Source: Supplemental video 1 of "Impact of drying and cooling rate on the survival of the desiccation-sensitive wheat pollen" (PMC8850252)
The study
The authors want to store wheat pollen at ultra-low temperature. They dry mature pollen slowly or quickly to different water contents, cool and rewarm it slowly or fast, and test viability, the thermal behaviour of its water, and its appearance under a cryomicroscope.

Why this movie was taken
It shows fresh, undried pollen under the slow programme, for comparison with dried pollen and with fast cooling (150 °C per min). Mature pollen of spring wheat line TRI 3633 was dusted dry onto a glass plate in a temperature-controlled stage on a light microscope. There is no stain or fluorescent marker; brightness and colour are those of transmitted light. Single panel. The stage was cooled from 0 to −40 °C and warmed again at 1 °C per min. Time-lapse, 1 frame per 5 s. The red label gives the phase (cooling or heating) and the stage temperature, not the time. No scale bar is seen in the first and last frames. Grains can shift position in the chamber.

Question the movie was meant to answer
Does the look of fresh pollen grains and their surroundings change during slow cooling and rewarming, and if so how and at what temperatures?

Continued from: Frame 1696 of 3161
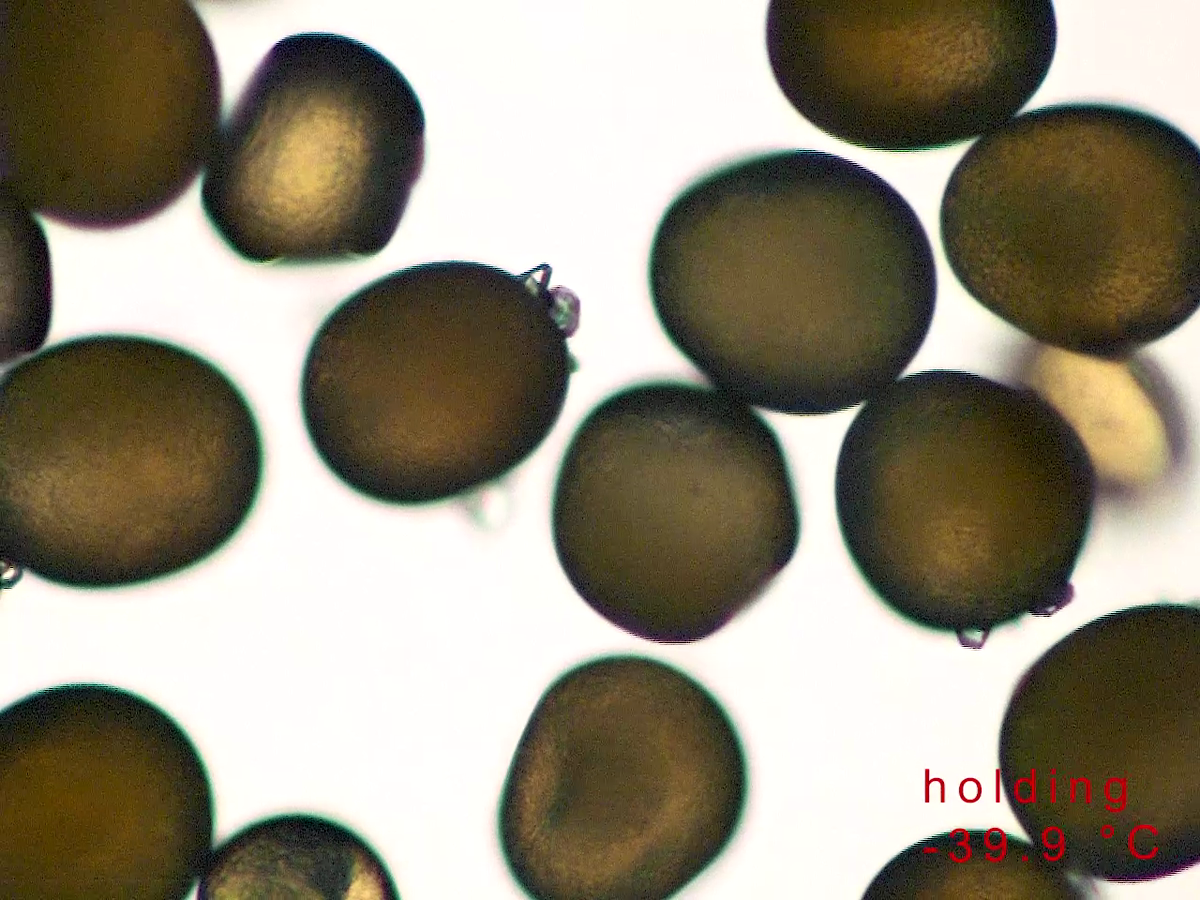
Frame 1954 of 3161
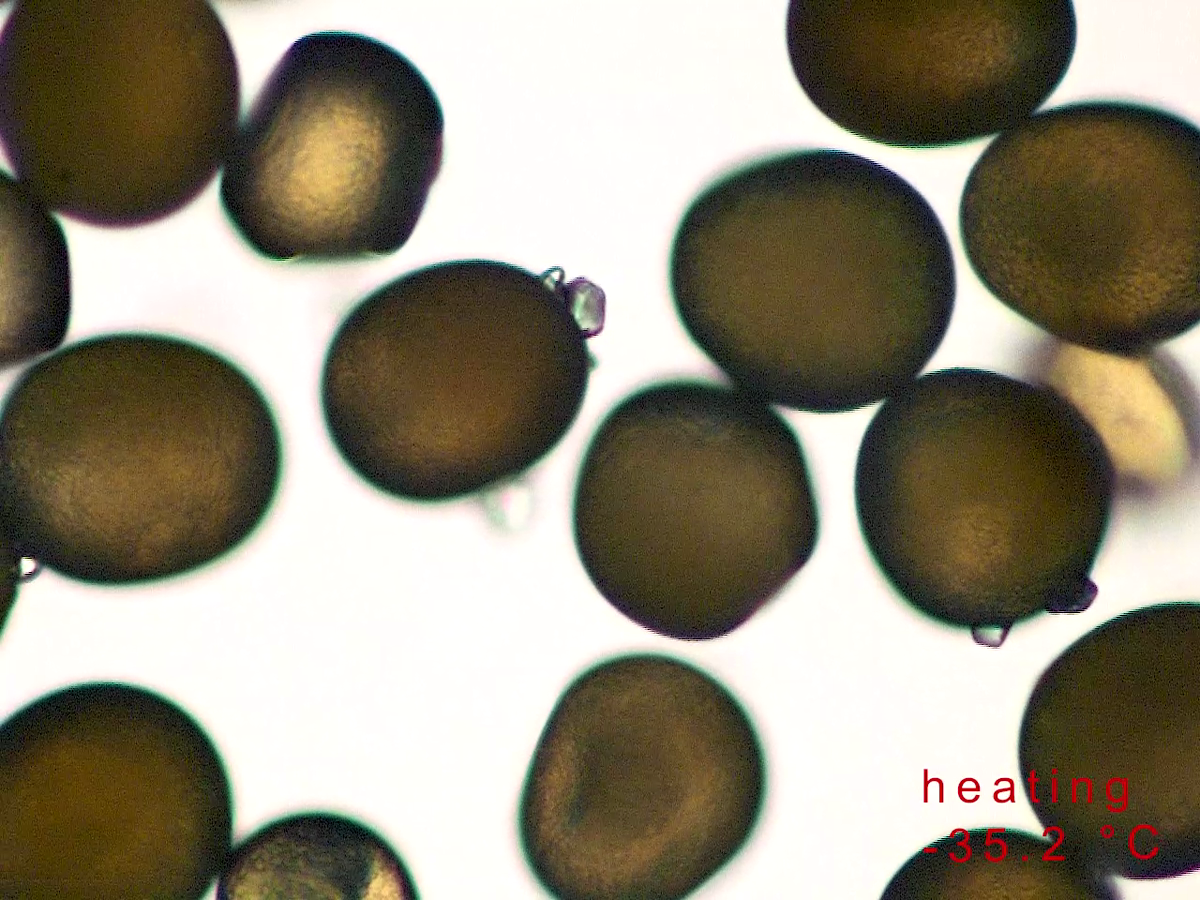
The grains' internal ice persists through the roughly three-minute hold and into warming. Those that darkened on freezing stay dark and smoothly rounded from −40.0 to −35.2 °C, so passing back through the freezing range does not reverse the change. This is expected: ice nucleates far below its melting point, and the grains should thaw only at a much warmer temperature.

The last grains to freeze, the trio's lower and upper-left ones and a grain at the upper edge, lose roughly a tenth of their remaining light, slowly and mostly during warming, while the earlier-frozen grains do not change. Ice formed at the coldest temperatures was probably the finest, and it may now be growing or coarsening as warming restores some water mobility.

The surface ice keeps gathering water. On the isolated grain the faceted crystal becomes fuller while the thin projecting loop beside it shrinks, and the crystals on the trio's right-hand grain also enlarge. Vapour is probably moving from sharp, fine ice to more compact crystals, and some may come from grains that hold no visible ice, because liquid water has a higher vapour pressure than ice. Transfer at this temperature is slow but not halted.

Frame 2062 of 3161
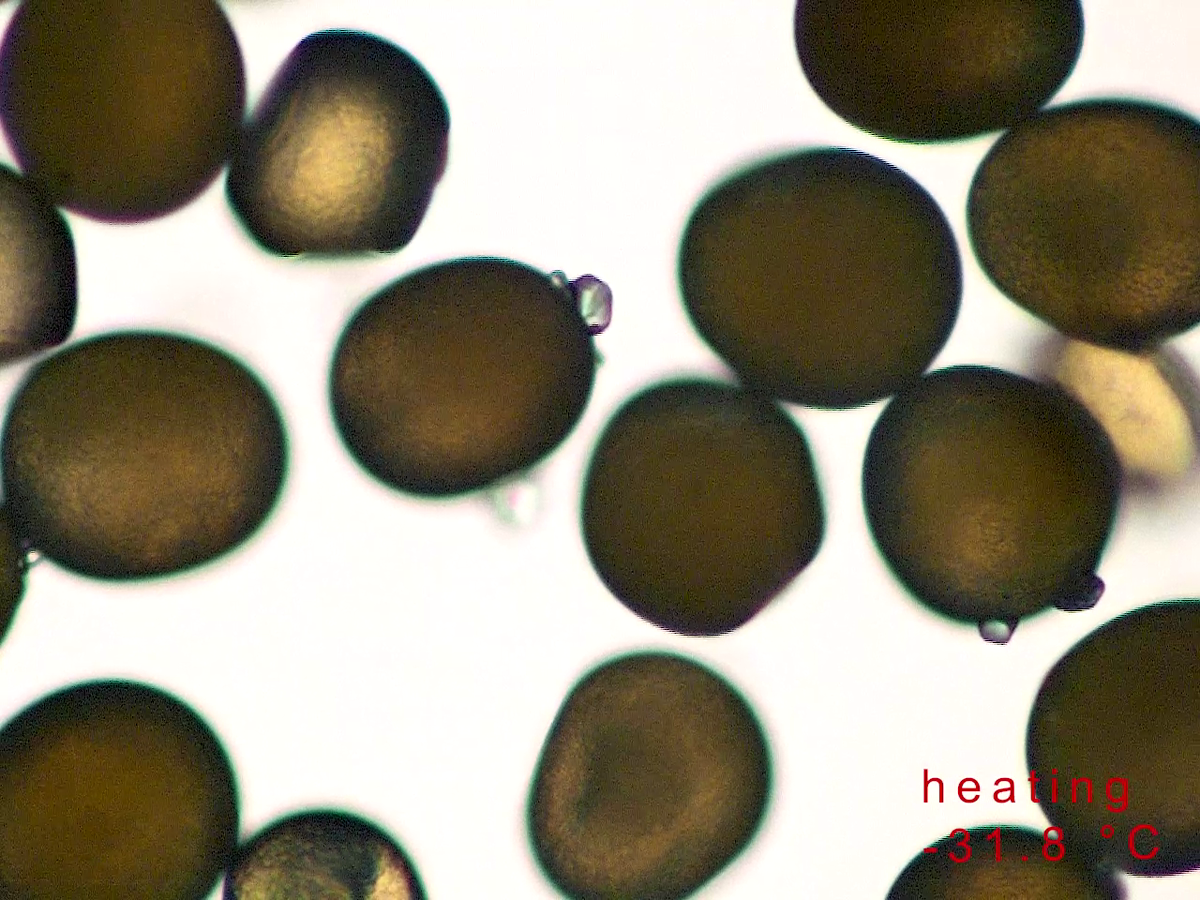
The ice in the grains that froze last is probably coarsening as they warm. From −35.2 to −31.8 °C the trio's lower and upper-left grains lose nearly a quarter of their remaining light, steadily and smoothly, until they nearly match the dark neighbour, and the late-freezing grain at the upper edge darkens in step with them. The grains that froze at −33 to −35 °C hardly change. Very fine crystals scatter little light; as small ones melt or merge into larger ones (recrystallization), scattering rises. Nucleation at a colder temperature would leave finer ice with more coarsening to do, which fits this split. Some slow growth of extra ice in viscous cytoplasm remains possible. In other cells, recrystallization during slow warming often damages membranes, but injury is not visible here.

Outside the grains, the isolated grain's thin ice loop shrinks to a nub and its main crystal stops growing, while the projection beneath the trio's right-hand grain becomes more compact, consistent with continued vapour transfer. The angular upper-left grain and the pale body remain unchanged, still fitting little freezable water.

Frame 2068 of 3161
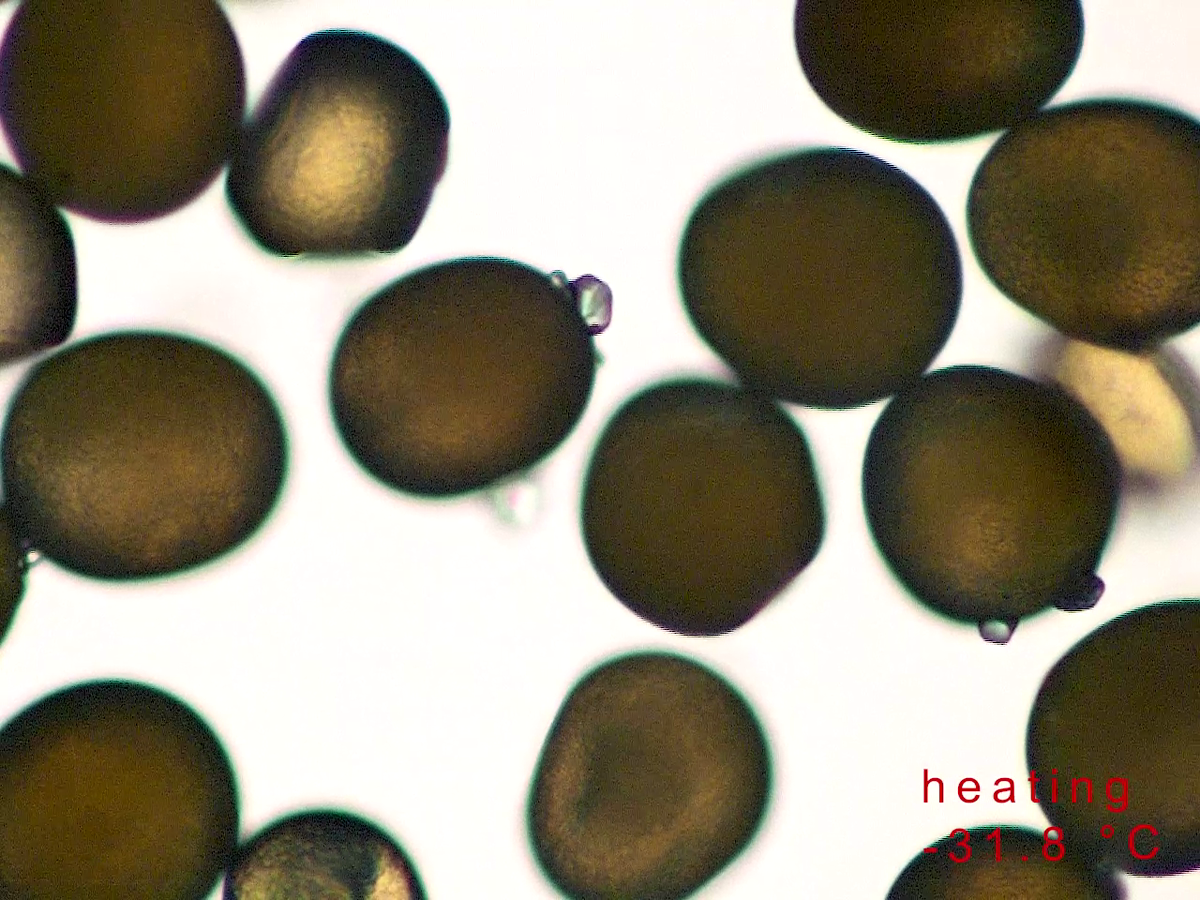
The frozen grains do not visibly change while the stage warms by about 0.2 °C around −31.8 °C. The trio's two slower grains keep the darkness they had just reached, and the lower one keeps its flattened flank. The crystals on the isolated grain and on the trio's right-hand grain keep their size and facets, and the angular upper-left grain and pale body stay light.

Only about ten seconds have passed. Ice coarsening and vapour transfer at this temperature showed only over several degrees of warming, so the stillness does not mean that either has stopped. No grain lightens or slumps, so there is no sign of melting yet.

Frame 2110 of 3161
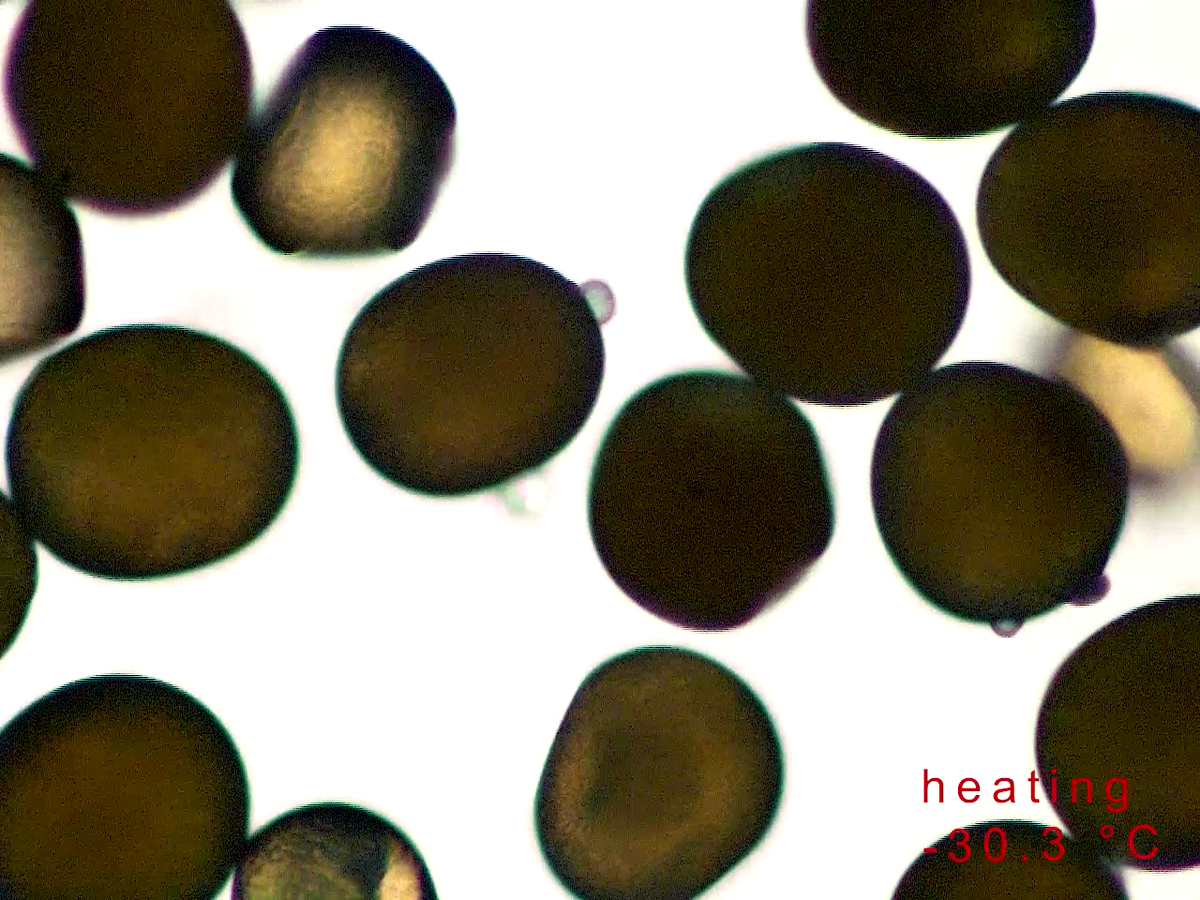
The ice on the grain surfaces is now being lost as well as rearranged. On the isolated grain the main crystal gradually becomes smaller and rounder down the interval, and the crystals beneath the trio's right-hand grain also shrink by −30.3 °C. They are probably subliming: far below melting, ice vapour pressure rises with warming, and small or sharp crystals lose water first. Because no larger crystals grow nearby, vapour probably escapes to the chamber air or to frost out of view. The remaining nub on the isolated grain vanishes in one step at about −31.7 °C, when the whole field shifts and gains contrast, so its exact end is uncertain; a late focus shift may also exaggerate the rounding.

Inside the frozen grains, ice clearly persists, with no lightening or slumping. The trio's two slower grains are now its darkest members. Much of that change comes with the same contrast step, but they lose about 40% of their light in it while grains that began about as bright lose 20–26%, so part is probably their own ice coarsening, perhaps during a short break in the recording. The pale angular grain keeps its bright centre, so it still gives no sign of extensive light-scattering ice.

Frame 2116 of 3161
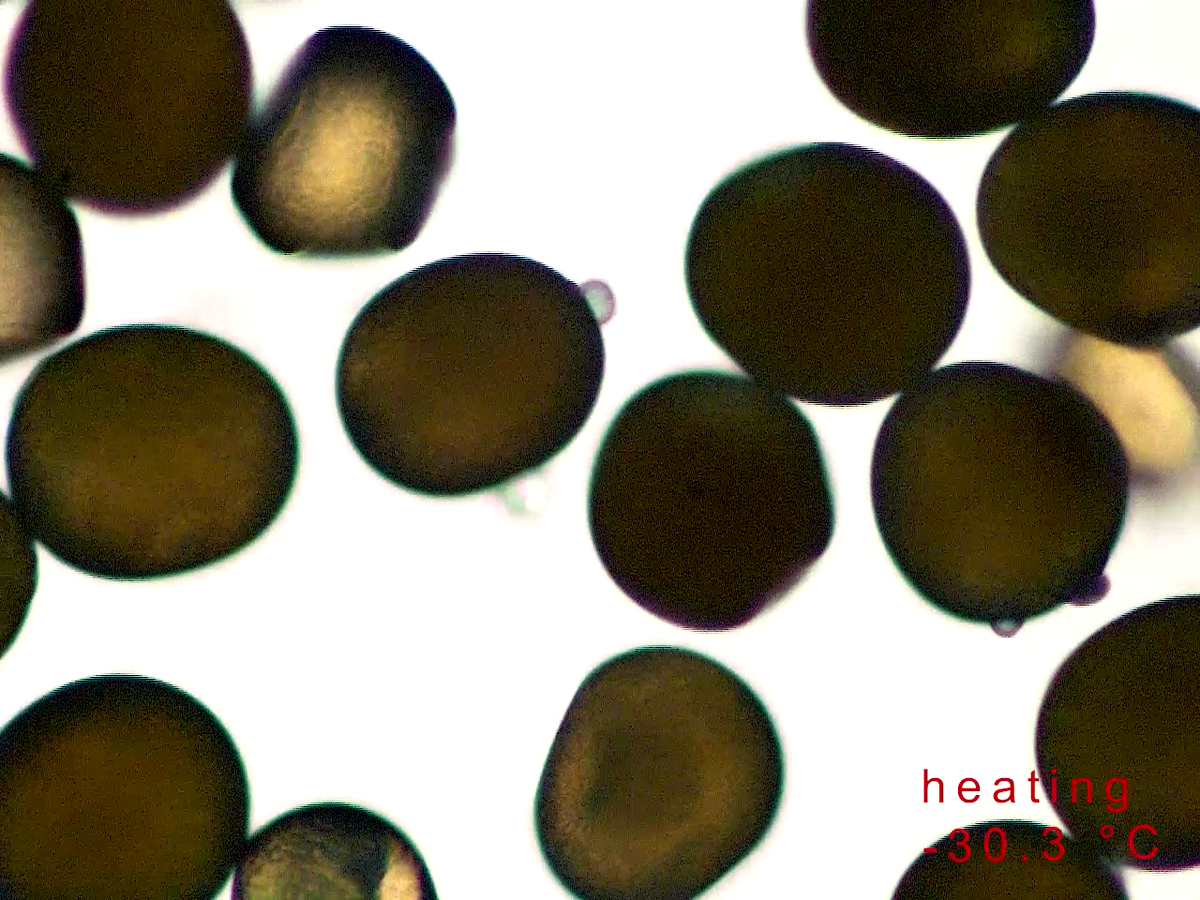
The pollen grains do not visibly change while the stage warms by about 0.2 °C around −30.3 °C. The frozen grains stay dark and rounded, the trio's two slower grains remain its darkest members, and the lower-centre grain keeps its shallow hollow. The surface crystals on the isolated grain and the trio's right-hand grain keep their size, and the angular upper-left grain and pale body stay light.

Only about ten seconds have passed. Sublimation of the surface ice and coarsening inside the grains showed only over a degree or more of warming, so this pause does not show that either has stopped. No grain lightens or slumps, so internal ice probably persists well below its melting range, and nothing here bears on whether the membranes have survived.

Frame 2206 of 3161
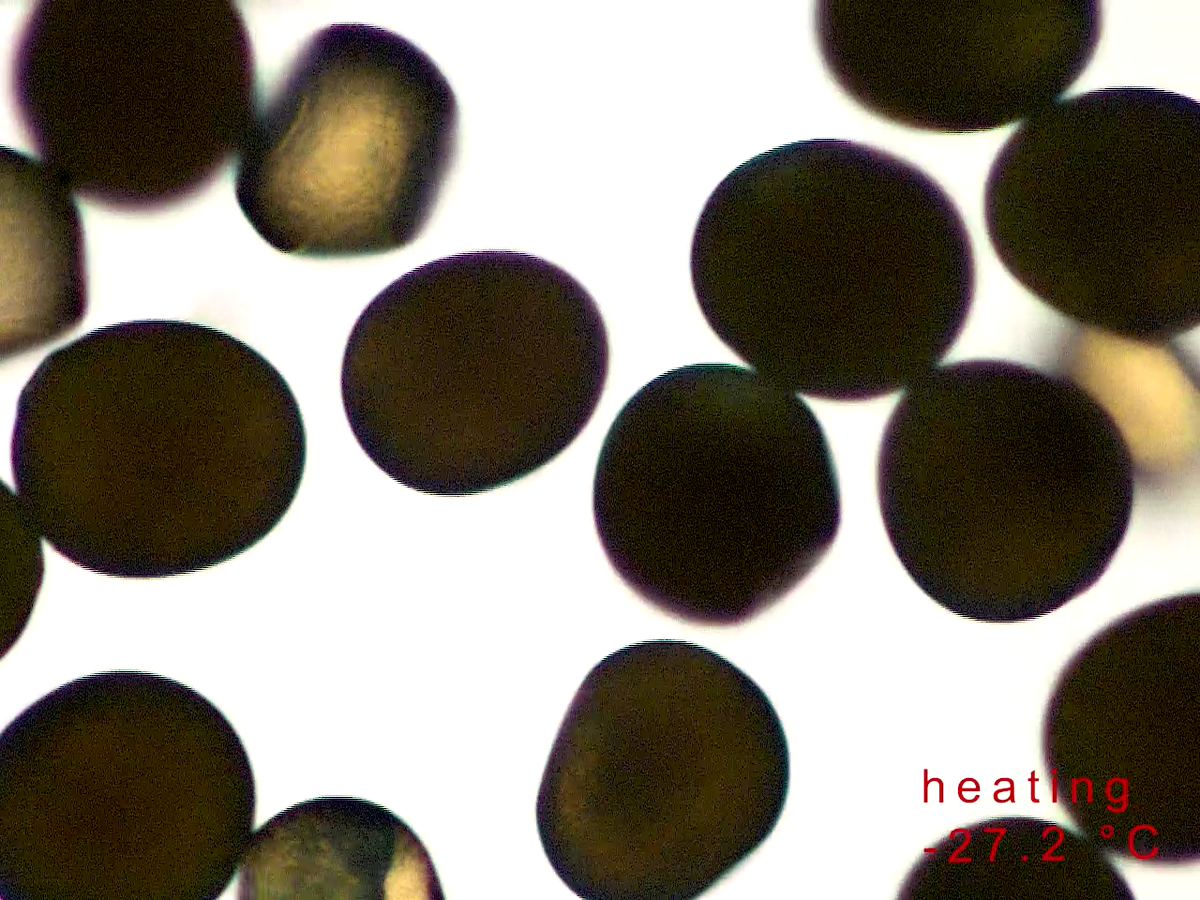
The frozen grains are losing the last of their surface ice while the ice inside them persists. The smaller crystal beneath the trio's right-hand grain has nearly vanished by about −29 °C, and the isolated grain's main crystal and the faint ice on its lower flank are gone by about −27.8 °C. The larger crystal on the trio's grain is down to a trace by then and absent at −27.2 °C. They dwindle without leaving droplets, far below melting, and no neighbour gains ice, which strengthens the case for sublimation to somewhere outside the visible group. Internal ice is probably shielded by membrane and wall, so any loss from it is slower.

Inside, nearly all frozen grains now darken gradually. The left oval loses almost half of its remaining light and the lower-centre and isolated grains roughly a third, so the grains that froze earlier are probably recrystallizing too, at a warmer temperature than the late-frozen pair. The pale angular grain keeps its light, so illumination does not explain this. A focus shift at −27.2 °C makes the left oval's newly flattened shoulder uncertain as a sign of water loss. No grain shows thawing.

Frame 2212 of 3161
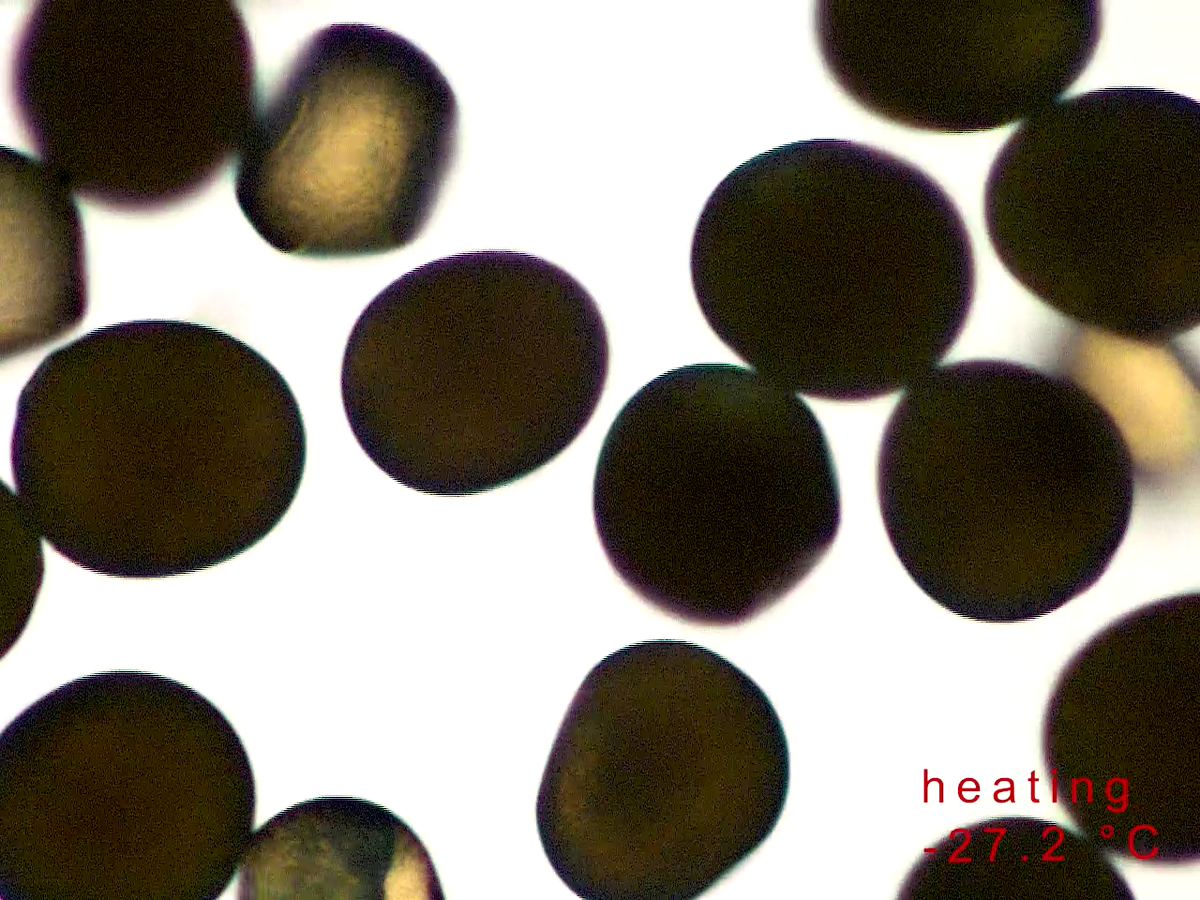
The pollen grains do not visibly change while the stage warms by about 0.2 °C around −27.2 °C. The frozen grains stay dark, no ice returns to the surfaces of the isolated grain or the trio's right-hand grain, and the angular upper-left grain and pale body stay light.

Only about ten seconds have passed. The left oval's flattened shoulder is still there, but a view this similar cannot settle whether it reflects water loss or only the recent focus shift. Recrystallization and vapour loss showed only over a degree or more of warming, so neither need have stopped. No grain lightens or slumps, so the internal ice probably persists, still well below its melting range.

